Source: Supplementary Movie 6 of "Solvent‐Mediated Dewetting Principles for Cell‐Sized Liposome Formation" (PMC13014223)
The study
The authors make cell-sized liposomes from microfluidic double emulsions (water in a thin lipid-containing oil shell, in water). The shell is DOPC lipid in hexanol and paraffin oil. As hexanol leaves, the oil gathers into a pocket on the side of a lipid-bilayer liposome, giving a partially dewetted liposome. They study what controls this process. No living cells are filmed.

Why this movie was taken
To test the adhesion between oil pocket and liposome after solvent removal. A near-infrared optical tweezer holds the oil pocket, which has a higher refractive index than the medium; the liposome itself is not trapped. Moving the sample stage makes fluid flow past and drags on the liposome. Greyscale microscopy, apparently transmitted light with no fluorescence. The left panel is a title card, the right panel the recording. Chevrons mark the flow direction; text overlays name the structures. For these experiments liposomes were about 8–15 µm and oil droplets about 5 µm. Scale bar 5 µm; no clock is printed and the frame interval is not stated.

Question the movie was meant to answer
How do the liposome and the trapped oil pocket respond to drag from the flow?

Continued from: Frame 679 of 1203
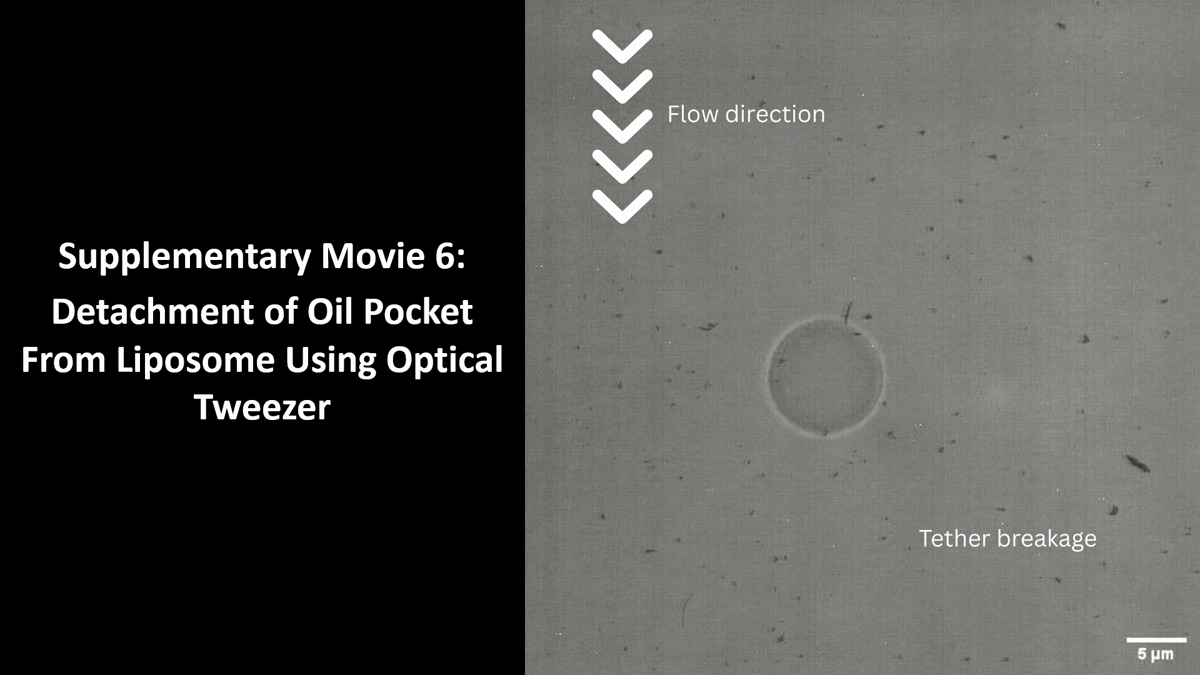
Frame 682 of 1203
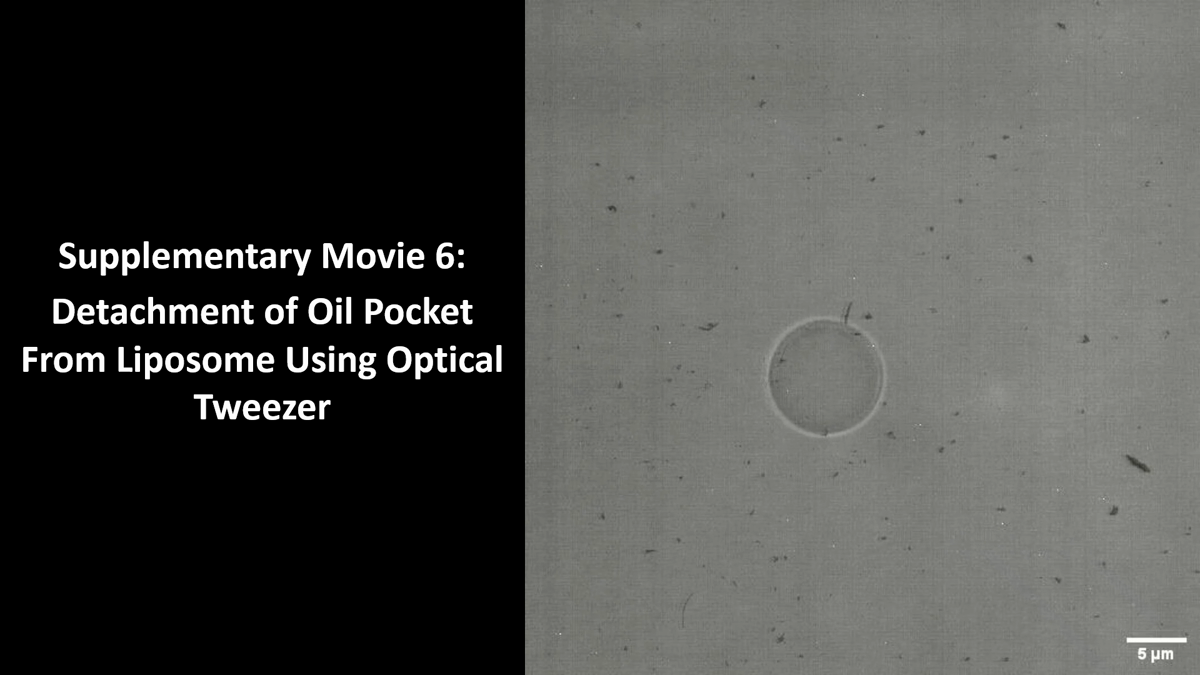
The trapped oil is held in a steady balance of forces at its upstream-displaced position. It shows no measurable movement, and its thin, round rim keeps its size and focus. The only clear change is that the flow chevrons and the tether-breakage label disappear, probably because the authors' annotated pulling sequence has ended.

If flow stopped exactly now, a trapped body should relax promptly to a new position, and this one does not. The labels therefore do not time the drag closely. The oil rested near its starting point both before the pull and for well over a hundred frames after it, so that is its best-supported unloaded position, and the present displacement most likely means steady drag in the reversed direction. A trap that has been moved would look the same over so few frames. No liposome or strand is visible, so the evidence for detachment is unchanged.

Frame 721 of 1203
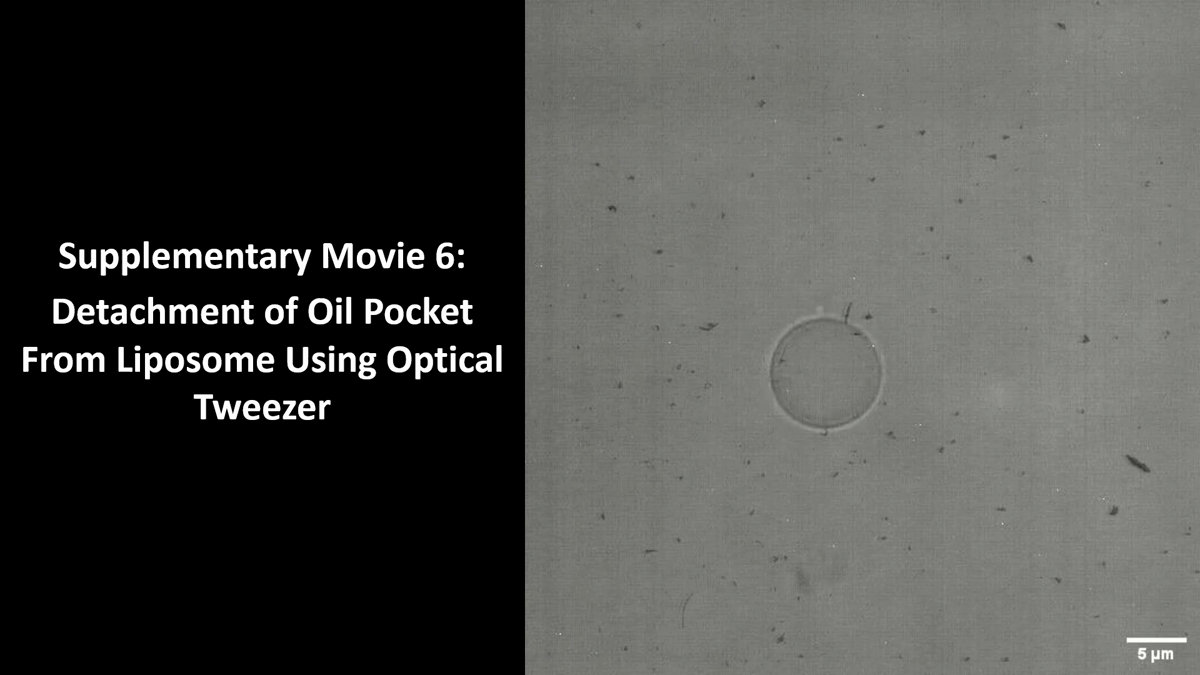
Reversed flow brings the liposome back toward the trapped oil. After a short hold the oil relaxes about 1.2 µm downstream as its halo broadens, then is loaded upstream again by about 1.6 µm, as an elastically held object would be while drag falls and returns. Late in the interval the faint, round vesicle comes into view downstream, and its leading edge has reached the oil's lower rim by the end. It moves several micrometres between sampled frames while the oil moves about half a micrometre, so the two are not moving together.

The vesicle's dark, lobed patch, about 17 µm from the oil's centre, now trails on the pole facing away from the oil. During the pull it sat on the pole facing the oil, so the liposome has turned about halfway round while out of view. A taut tether anchored at that patch would have kept it facing the oil, so this supports release.

A tiny bright bump now rides on the oil's upstream rim. It could be the lipid or oil remnant that gathered on the downstream rim earlier, swept round to the new lee side of the oil.

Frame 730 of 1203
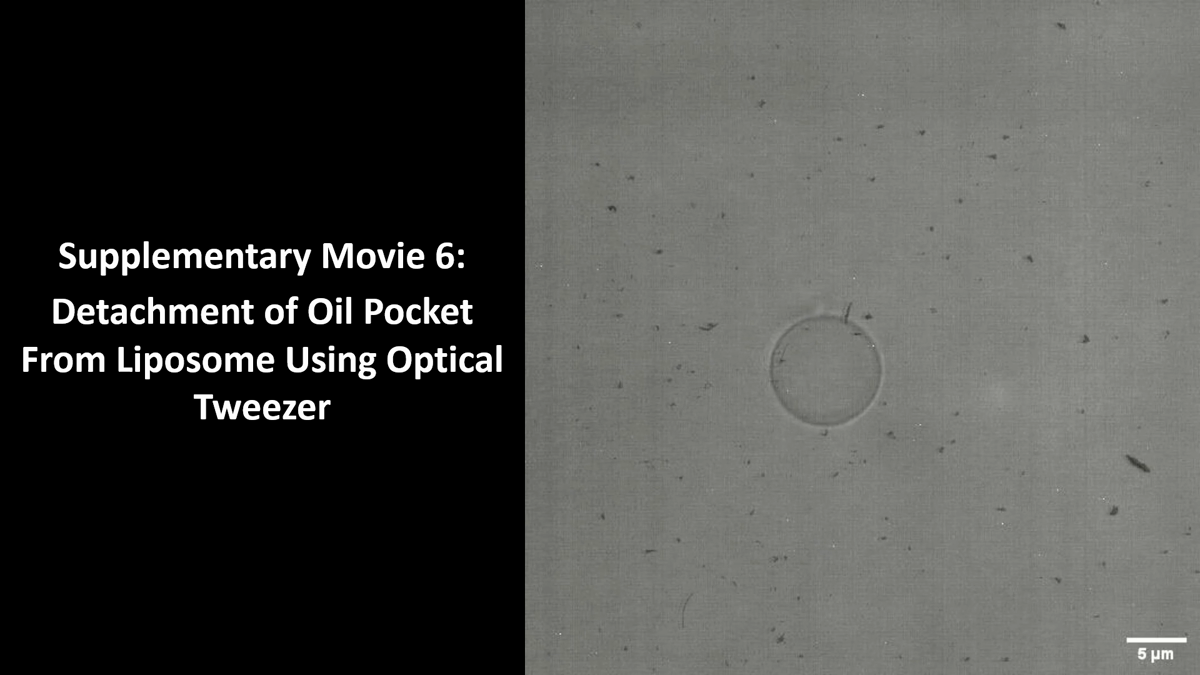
The liposome is carried straight past the trapped oil, above or below it, which shows that the two are no longer held together. The faint disc covers the oil in the middle of the interval and has almost cleared its upstream side by the end. Its lobed patch moves about 7 µm in the first three frames, is hidden behind the oil, and appears as a smudge at the upstream rim where the same speed would put it.

The oil is pushed sharply out of focus exactly while the vesicle overlaps it, then returns, although it shifts only 0.2–0.4 µm sideways. Contact or squeezed fluid between the two bodies probably displaced it along the viewing axis; a brief refocus by the operator is less likely but possible.

The contrast also inverts: the interior becomes bright inside a dark outer ring, so the oil has probably crossed to the other side of focus. This strong lens-like behaviour fits a high-index oil droplet. The vesicle, which gives almost no contrast, passes through without being captured, as expected when interior and medium have similar indices. Flow here may simply be too fast for weak trapping to show.

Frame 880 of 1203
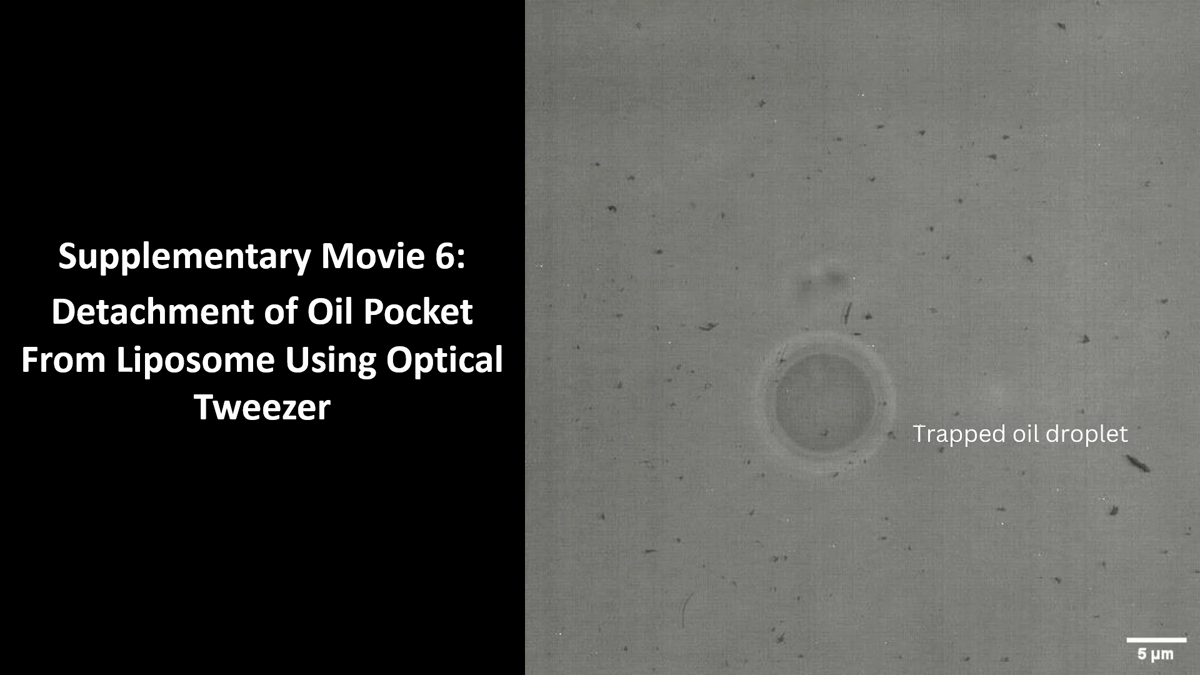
The liposome, free of the oil, is swept to and fro by the flow while the trapped oil is only nudged. The vesicle first continues upstream until its patch is about 30 µm from the oil's centre. The flow then reverses or stops: the oil gives up its upstream displacement, moving about 2.7 µm downstream, and the patch drifts slowly back. It then rides downstream nearly 19 µm in one quick phase and stops short of the oil, on its upstream side, with the membrane about 3 µm from the oil's surface. The oil moves only about 0.7 µm downstream during that phase and recovers.

This comparison is telling. A freely moving liposome crossing the field goes with little displacement of the oil, whereas during the pull the liposome crept while the oil was displaced by several micrometres. Something was holding the liposome then and is not holding it now, if the playback rate is constant.

The vesicle is a round, faint disc with its two-lobed patch on the pole facing the oil. The tiny bump on the oil moves inward from the rim across its face, as a remnant on a fluid interface could. No strand joins the two bodies.

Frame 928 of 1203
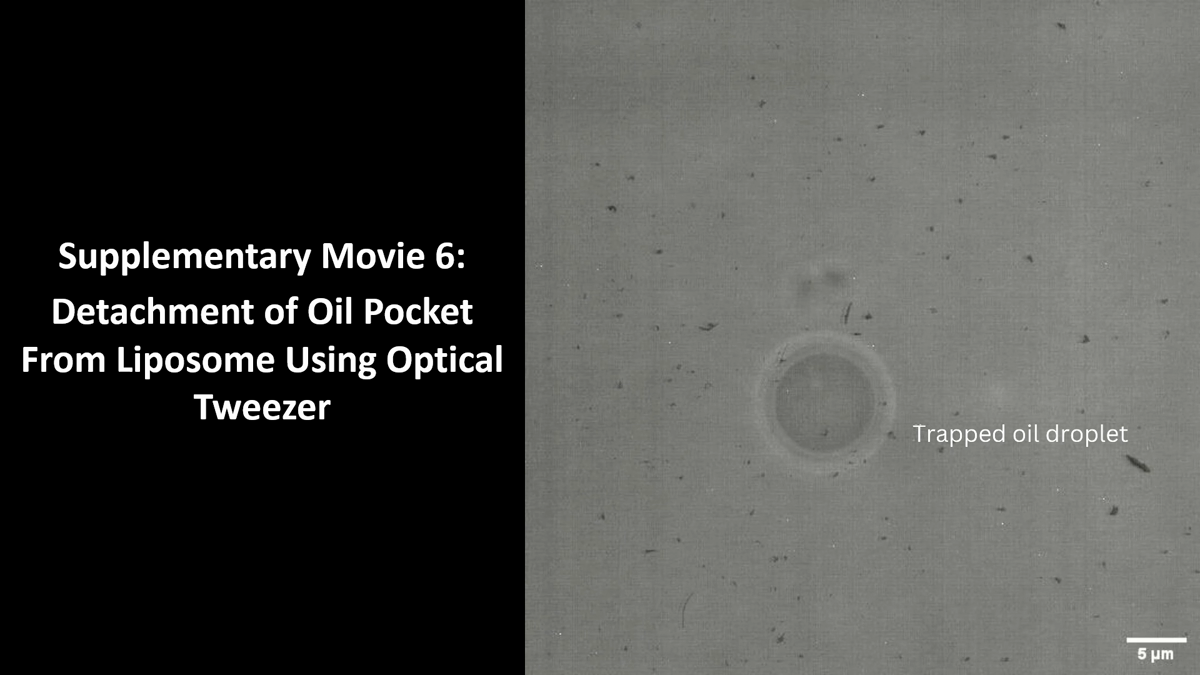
The system is at rest: the trapped oil keeps its position, round shape and broad halo, and the liposome, a faint round disc with a two-lobed patch on its near pole, stays just upstream of it. Drag is therefore probably near zero or unchanging, with the stage stopped. The steady halo also gives no sign of movement along the viewing axis.

This pause tests little. In still fluid, a free vesicle of this size would wander only slowly by Brownian motion, and the frame interval is unknown. If an elastic lipid tether under tension still joined the two, it should draw the free liposome in. The constant gap of about 3 µm argues weakly against one, but a slack tube, or a vesicle resting on the chamber wall, would look the same. The label still names only trapped oil.

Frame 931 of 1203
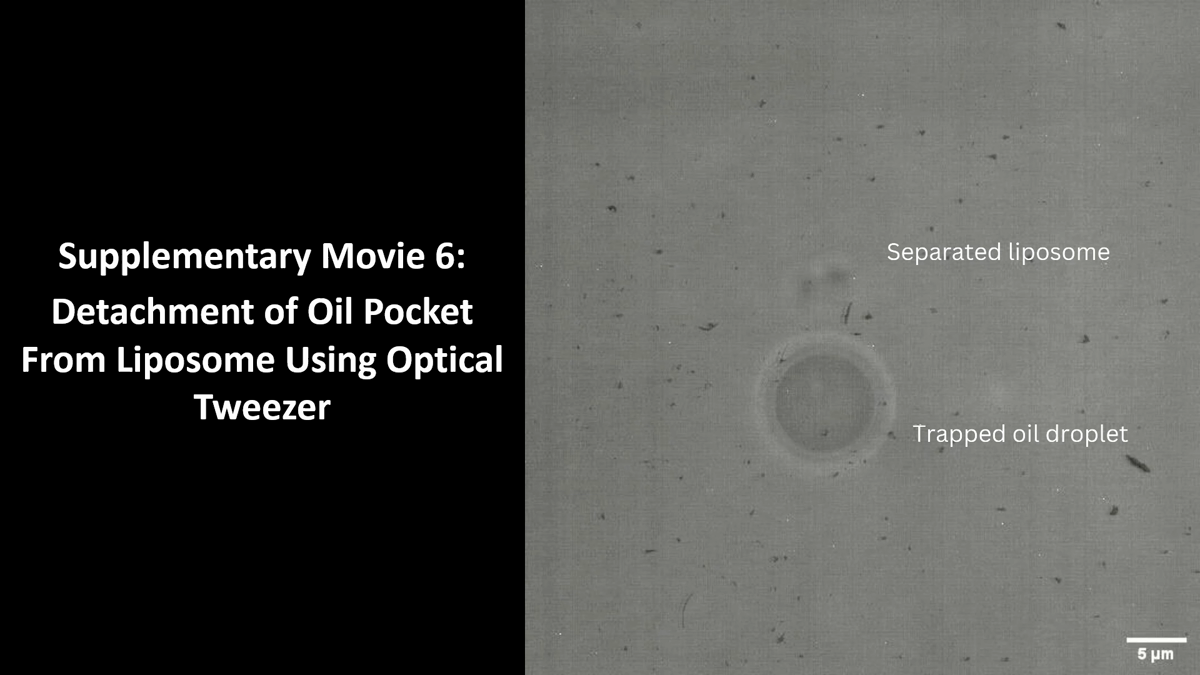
The system stays at rest over these few frames: the trapped oil and the liposome upstream of it keep their positions, with any change in the vesicle's lobed patch no larger than flicker. The new "Separated liposome" label, placed beside the patch, identifies it as part of the liposome. The patch, only about 5 µm across, is the conspicuous part, but it sits on the near pole of a much larger and fainter round disc, which is the vesicle itself.

On this reading the earlier passage of the whole vesicle past the oil is good evidence of mechanical separation, because the two moved independently and the trap did not capture the liposome, as expected for a water-filled, low-index body. The disc looks round and unbroken, so the vesicle appears to have survived losing its oil pocket. The patch is probably lipid or a little oil left at the former attachment site, so removal of oil may be incomplete. The vesicle left view in between, but the same size and the same lobed patch make it very likely the same one. A slack nanotube remains possible.

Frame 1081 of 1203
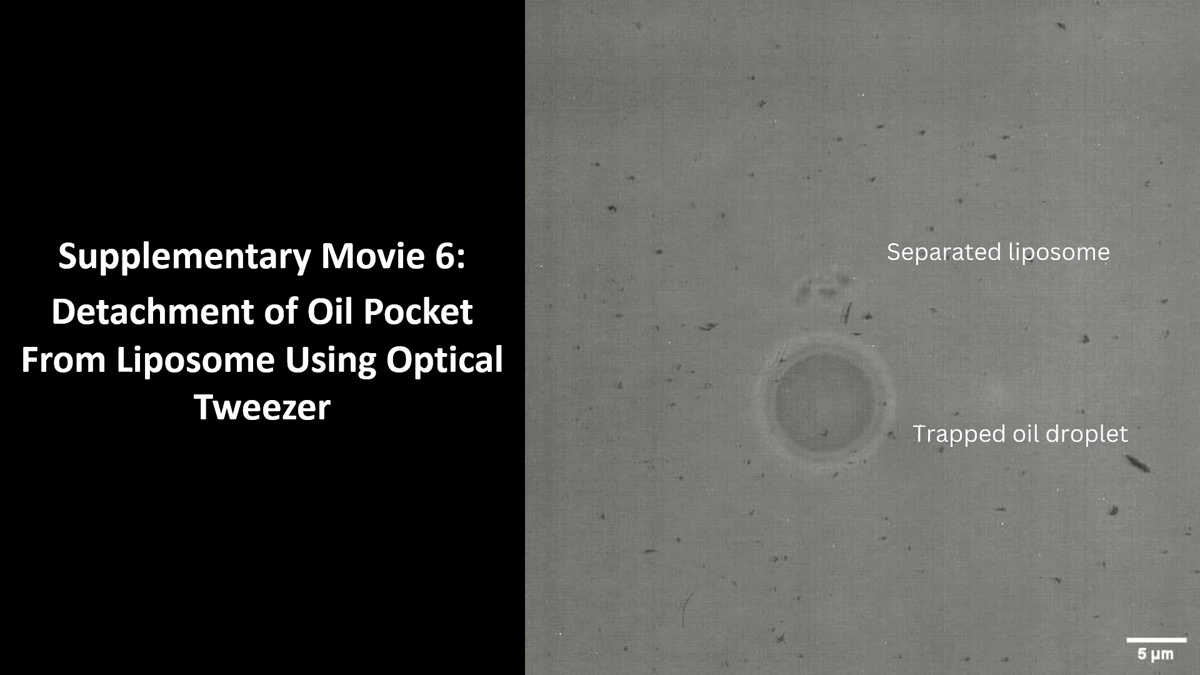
The liposome and the trapped oil sit apart, apparently in still fluid, while the focal plane moves through the vesicle. Its faint disc and its patch blur together midway and then recover sharper than before, while the oil keeps its position and round shape and its halo only softens and recovers. Probably the operator focused through the vesicle. In many tweezers the trap moves with the imaging objective, so a trapped body would stay near the same focus while an untrapped one would not. The liposome moving slightly up or down is an alternative.

In better focus, the patch is a cluster of several small lobes, about 4–5 µm across in all, lodged on the near pole of an otherwise smooth, round vesicle. It is probably lipid aggregate or tiny oil droplets left where the pocket was attached, rather than the vesicle itself, so detachment seems to have left residue on the membrane. The patch's centre ends perhaps 0.5 µm nearer the oil, but a different focal slice could explain that, and the vesicle's far edge does not move measurably, so it is weak evidence for a tether. No strand appears.

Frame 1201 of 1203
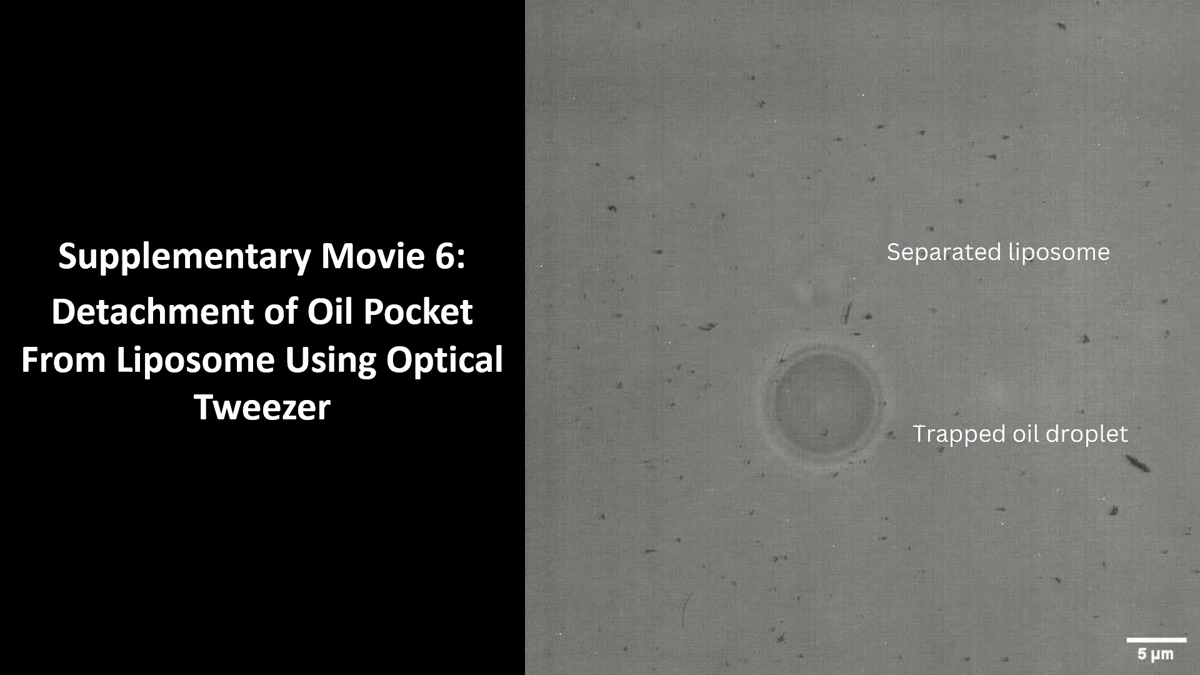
The two bodies remain apart in what is probably nearly still fluid, and the liposome's membrane comes into focus as a thin, closed, round rim about 15 µm across. That is at the top of the size range reported for these liposomes, and its smooth circular outline shows an intact vesicle after detachment. Its lobed patch stays on the near pole and changes from dark to bright, then fades without changing place. Such a reversal is expected when focus crosses material that refracts light, so the lobes are probably lipid or oil residue rather than absorbing debris, and the fading is not evidence of dissolution or bursting.

The oil stays in place and round, but its rim sharpens into finer rings midway, so its focus changes a little too. The different focal behaviour of the two bodies is therefore not clean evidence of mechanical independence, since blur alters a faint rim and small lobes more than a strongly refracting droplet.

The gap of about 3 µm does not visibly close. Overall, the bodies' independent movement under flow supports separation. The tether itself was never resolved as a strand, and its presence is inferred from beads, load and recoil.

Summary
The system is a DOPC vesicle carrying leftover oil. The tweezer holds the high-index oil, a round body about 10 µm across, while flow drags on the liposome, a very faint disc about 15 µm across with a dark, lobed patch on the pole that faced the oil. By frame 76 the liposome has swung out from behind the oil. Its patch parts slowly from the oil's rim by 232 and leaves view with the liposome by 355, when the oil sits about 4 µm downstream of its start. Small beads appear between them. "Tether breakage" is labelled by 358, but the oil recoils only after 430, as a bead returns from downstream. The oil is near its start by 607, and about 2 µm beyond it by 679, probably under reversed flow. The liposome returns, passes over or under the oil between 721 and 730, travels on upstream, and comes back to stop about 3 µm short of it by 880. It stays there, labelled "Separated liposome" from 931, through 1201. Real times are unknown.

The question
Largely answered. The oil shifts with load and returns to the same rest point three times, as elastic trapping predicts, and stays round. The liposome is pulled away and later moves independently past the oil, with its old attachment site turned away (721), so it is separated. A tether is well supported but not resolved: the liposome crept during the pull while the oil was displaced by several micrometres, whereas the free liposome later moved far faster with the oil displaced by under 1 µm (880). Beads moved on the axis between them against the flow (355, 454–457). The 1.2 µm recoil is the likeliest rupture, but a change in flow cannot be excluded, because the liposome was out of view. Force cannot be given without stage speed or trap stiffness.

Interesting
First, detachment seems to leave residue on both partners. The liposome keeps a lobed cluster 4–5 µm across where the oil was attached (1081), and the oil keeps tiny nubs where beads docked (607, 721). The vesicle outline is closed and round (1201), so it survived. The positions are fairly sure; the composition is a guess. In another method, octanol pockets pinch off by themselves with some help from shear (PMC4735860), so comparing residue after spontaneous and forced release, with separate oil and lipid dyes and a leakage dye, would test what pulling costs.

Second, the oil droplet is about twice the reported size. Its strong lens effect (730) supports oil; a larger pocket in this particle is the simplest reason. Measuring many pairs would settle it.

Third, the oil was driven sharply out of focus just while the liposome overlapped it (721–730). This suggests that passing vesicles push trapped droplets axially, though refocusing is possible. Three-dimensional tracking with logged stage, focus and flow would test this, and would separate drag from tether load during the recoil after 430.

